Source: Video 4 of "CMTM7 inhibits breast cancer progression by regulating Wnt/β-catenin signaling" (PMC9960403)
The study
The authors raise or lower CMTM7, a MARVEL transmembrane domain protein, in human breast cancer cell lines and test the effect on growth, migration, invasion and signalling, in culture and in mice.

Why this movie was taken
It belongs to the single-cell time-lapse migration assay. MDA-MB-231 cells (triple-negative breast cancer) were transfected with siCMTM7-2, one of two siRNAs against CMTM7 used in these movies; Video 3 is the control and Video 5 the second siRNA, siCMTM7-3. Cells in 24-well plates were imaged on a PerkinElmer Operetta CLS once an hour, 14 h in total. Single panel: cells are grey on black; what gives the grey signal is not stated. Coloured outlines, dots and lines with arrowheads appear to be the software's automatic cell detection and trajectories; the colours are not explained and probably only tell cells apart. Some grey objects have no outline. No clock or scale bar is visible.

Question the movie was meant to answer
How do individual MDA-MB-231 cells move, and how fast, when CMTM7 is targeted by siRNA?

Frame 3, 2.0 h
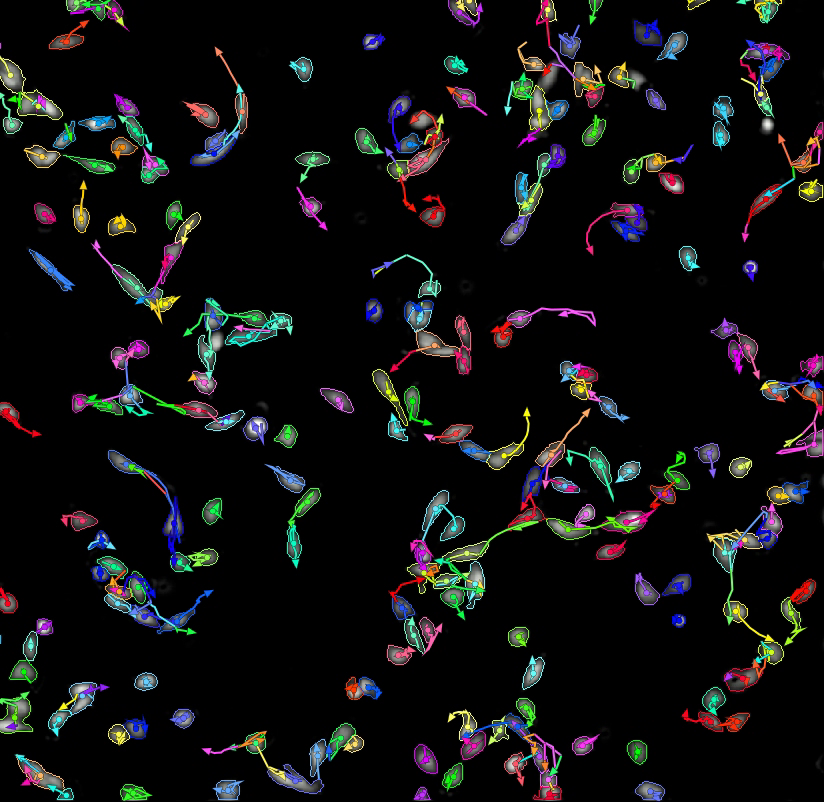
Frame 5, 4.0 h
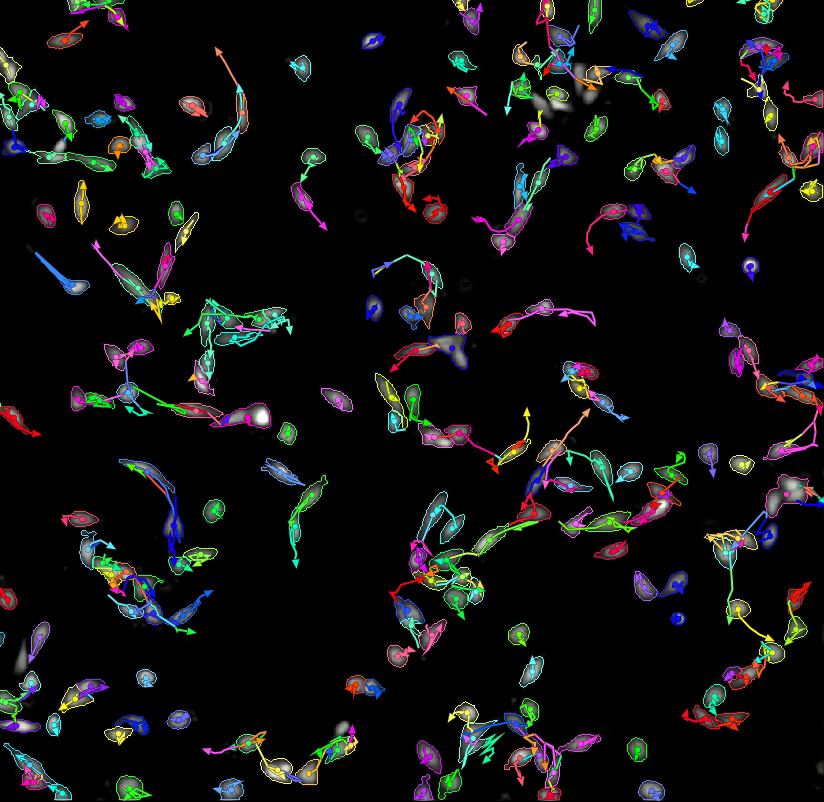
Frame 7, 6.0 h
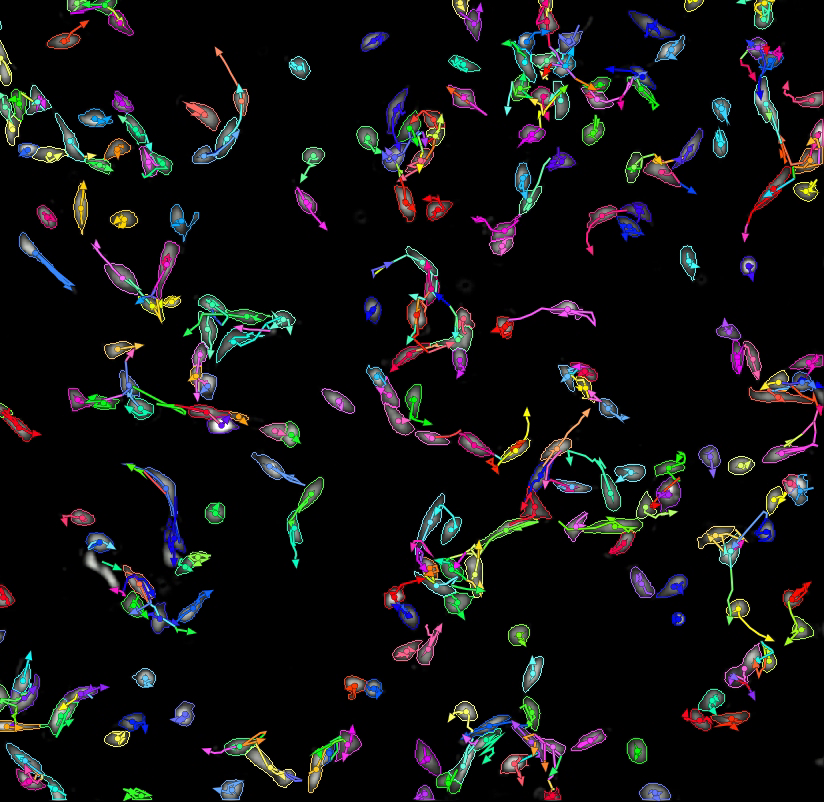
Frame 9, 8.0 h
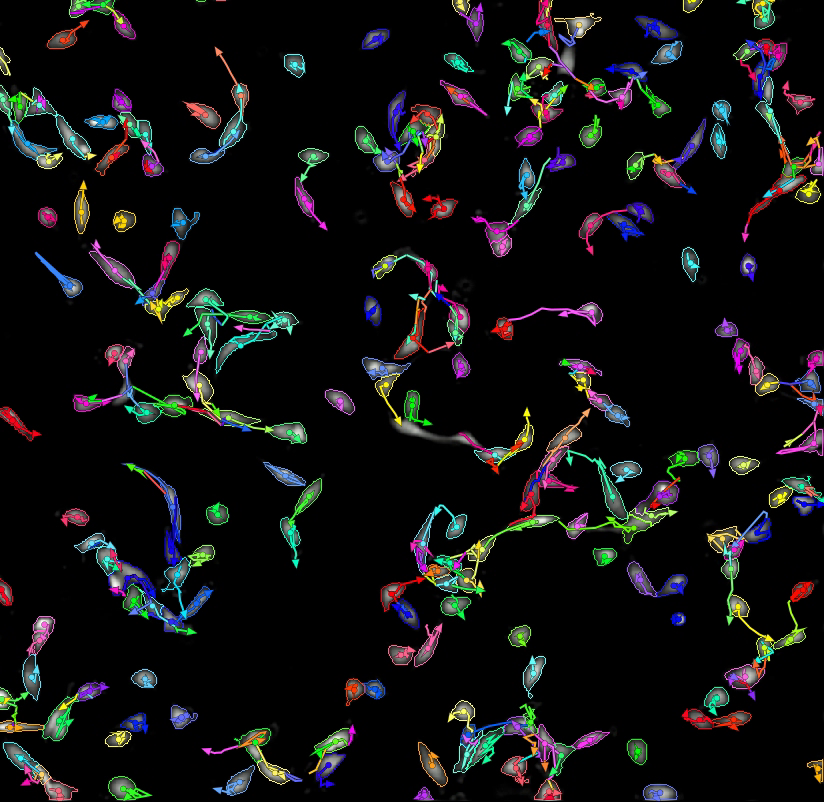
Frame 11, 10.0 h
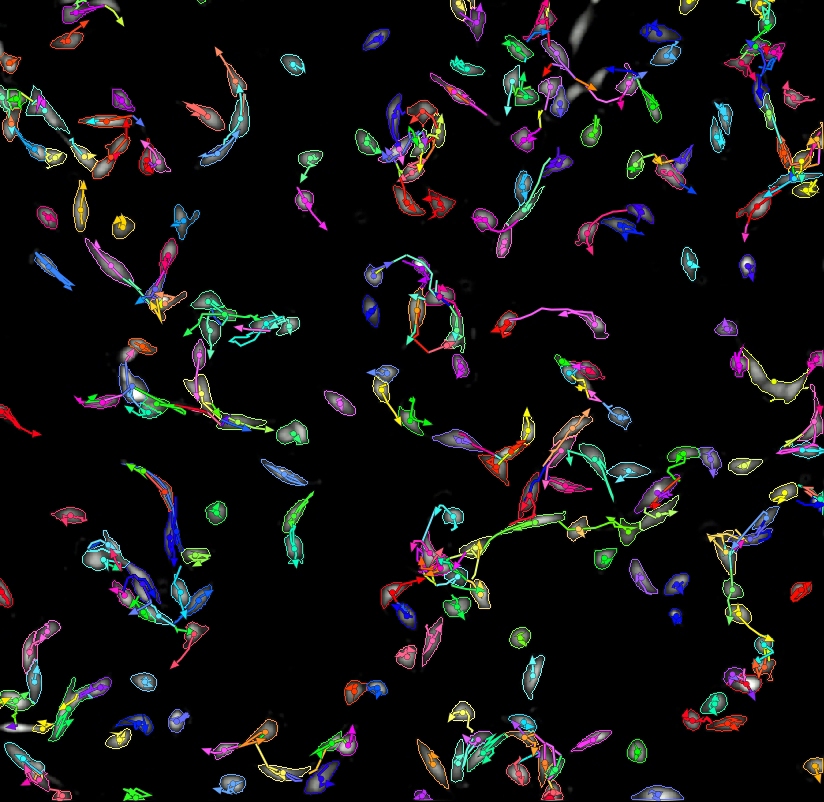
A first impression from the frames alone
One cell repeatedly exchanges front and rear along a fixed axis, at near-regular intervals. Frames: the body lies at the upper end near 1, 6 and 11 h and at the lower end near 3-4, 8 and 14 h, with stretched forms between and almost no net travel. Established: MDA-MB-231 cells on paired adhesive sites can hop back and forth, and Rac1/RhoA can be bistable in this line. Inference: an internal polarity oscillator or refractory period sets the turn time on apparently open substrate. A groove or adhesive strip could impose the axis, but would not by itself set the timing. A motile cell like this scores low on displacement.

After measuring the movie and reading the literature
A cancer cell shuttling along one line
One isolated breast cancer cell ran back and forth along the same short line for 14 hours, but with only four complete intervals between turns the movie gives no good evidence of an internal clock, and one similar cell in another movie turned irregularly.

What cannot be tested comes first: no matrix, adhesion or polarity marker is imaged, sampling is hourly, there is one field per condition, and the paper's own panel for these movies (Fig. S5G) could not be opened.

The first reader's observation holds. One isolated spindle-shaped MDA-MB-231 cell, of about 65 isolated cells tracked in this movie, travels up and down one oblique line. Its body centre keeps 98.6% of its variance on one axis, turns at 1, 4, 6, 8 and 11 h, and covers 325 px to end 13 px from its start. It is one body in every frame, nearby slow cells do not move with it, and the only repeated frame is the last.

The claim of an internal clock is not supported, though not excluded. There are four complete intervals, 3, 2, 2 and 3 h. In favour, a 5-h sine fits with R2 0.72, which unconfined correlated noise reaches in only 1-4% of runs. Against, the cell was picked because it looked rhythmic, its interval spread is ordinary for the same noise (14-20%), and a walker between two assumed ends with random reversals fits as well in 11-42% of runs. That walker is a crude match: it does not wait at the ends or cross as fast as this cell. A second shuttler, in the siCMTM7-3 movie, turns at 5, 6, 10 and 12 h, which is irregular; the software broke it into three tracks, so its identity is a little less certain.

What holds a cell to a line? In the second cell a thin tail lies on the path and the body returns over it; another cell in the main movie goes back along its own path. I infer self-retracing on a trail or retained tail, about 55%. A scratch or strip stays possible because faint signal is clipped to black. Footprint-driven oscillation is published for MDCK and Caco2 on printed lines, and MDA-MB-231 cells hop between printed squares. What is left is two cells without a described pattern.

The paper analyses mean speed; its text, legends and Fig. 3 show no reversals. Confirmed shuttlers number 1 of 65, 1 of 59 and, in control, 0 of 20, too few to tie the behaviour to CMTM7. The finding is real, mostly expected, and a caution that path speed and net displacement can rank one cell oppositely.

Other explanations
1) Internal polarity oscillator or refractory timer: about 15%. For: a 5.0-h sine fits this cell (R2 0.72), and unconfined AR(1) noise reaches that in only 1-4% of runs, though this is uncorrected for choosing the cell. Its interval spread is not unusual for the same noise (14-20% of runs as even or more even). Against: four intervals; the bounded walker does as well; the second shuttler turns at 5, 6, 10, 12 h. The timer is not excluded. 2) Pre-existing scratch, groove or adhesive strip: about 25%. For: straight corridor, neighbours also on narrow paths. Against: nothing visible on the bare line when the cell is away, a weak test because dim signal is clipped to black; sideways bending at the ends. 3) Mis-tracking or several cells in one outline: about 3% for the main cell (one body, enclosed area 328-420 px in every frame). For the second cell identity is less sure: the software broke it into three tracks and it is absent as an outline before frame 3. 4) Drift or repeated frames: excluded apart from the last frame.

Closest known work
Nearest opened: PMC8257581 (passages), d'Alessandro 2021. Same: isolated cells reverse repeatedly on one axis, with oscillations attributed to their own deposited footprint. Different: MDCK and Caco2, printed lines, 48-96 h, regular. Left as new here: two MDA-MB-231 cells doing something similar with no imposed pattern described, mechanism untested. PMC12392504 (opened by passages), Zadeh and Camley 2024: same cell line hops persistently between two adhesive squares, modelled by inhibition of the front at edges; different: imposed pattern. PMC11145245 (not openable; title from the reference list): footprints and confined, oscillatory or exploratory migration; may already cover this reading, so newness is unsure. PMC10014943 (opened): Rac/Rho/paxillin oscillations and direction changes in CHO-K1, the published basis nearest to rival 1. PMC7380942 (opened): Rho GTPase waves in MDA-MB-231 front and rear, not timed body reversals. PMC4802415 (abstract only): Rac1/RhoA bistability in MDA-MB-231.

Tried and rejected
First automatic tracker (opening radius 4, 52-px links) missed the known shuttler, so its counts were discarded. The second recovered it with the same turn times, but several other hits are jumps between neighbours; only cells checked by eye were counted. Inspected and not counted: a tapering cell in siCMTM7-3 that rocks mainly within its own length, and a red cell at the left edge overlapping another cell and the border. Not inspected by eye: the remaining automatic hits, including x 200, y 111 with 8 turns in the main movie, so more shuttlers could exist. Physical lengths not computed, no scale given.

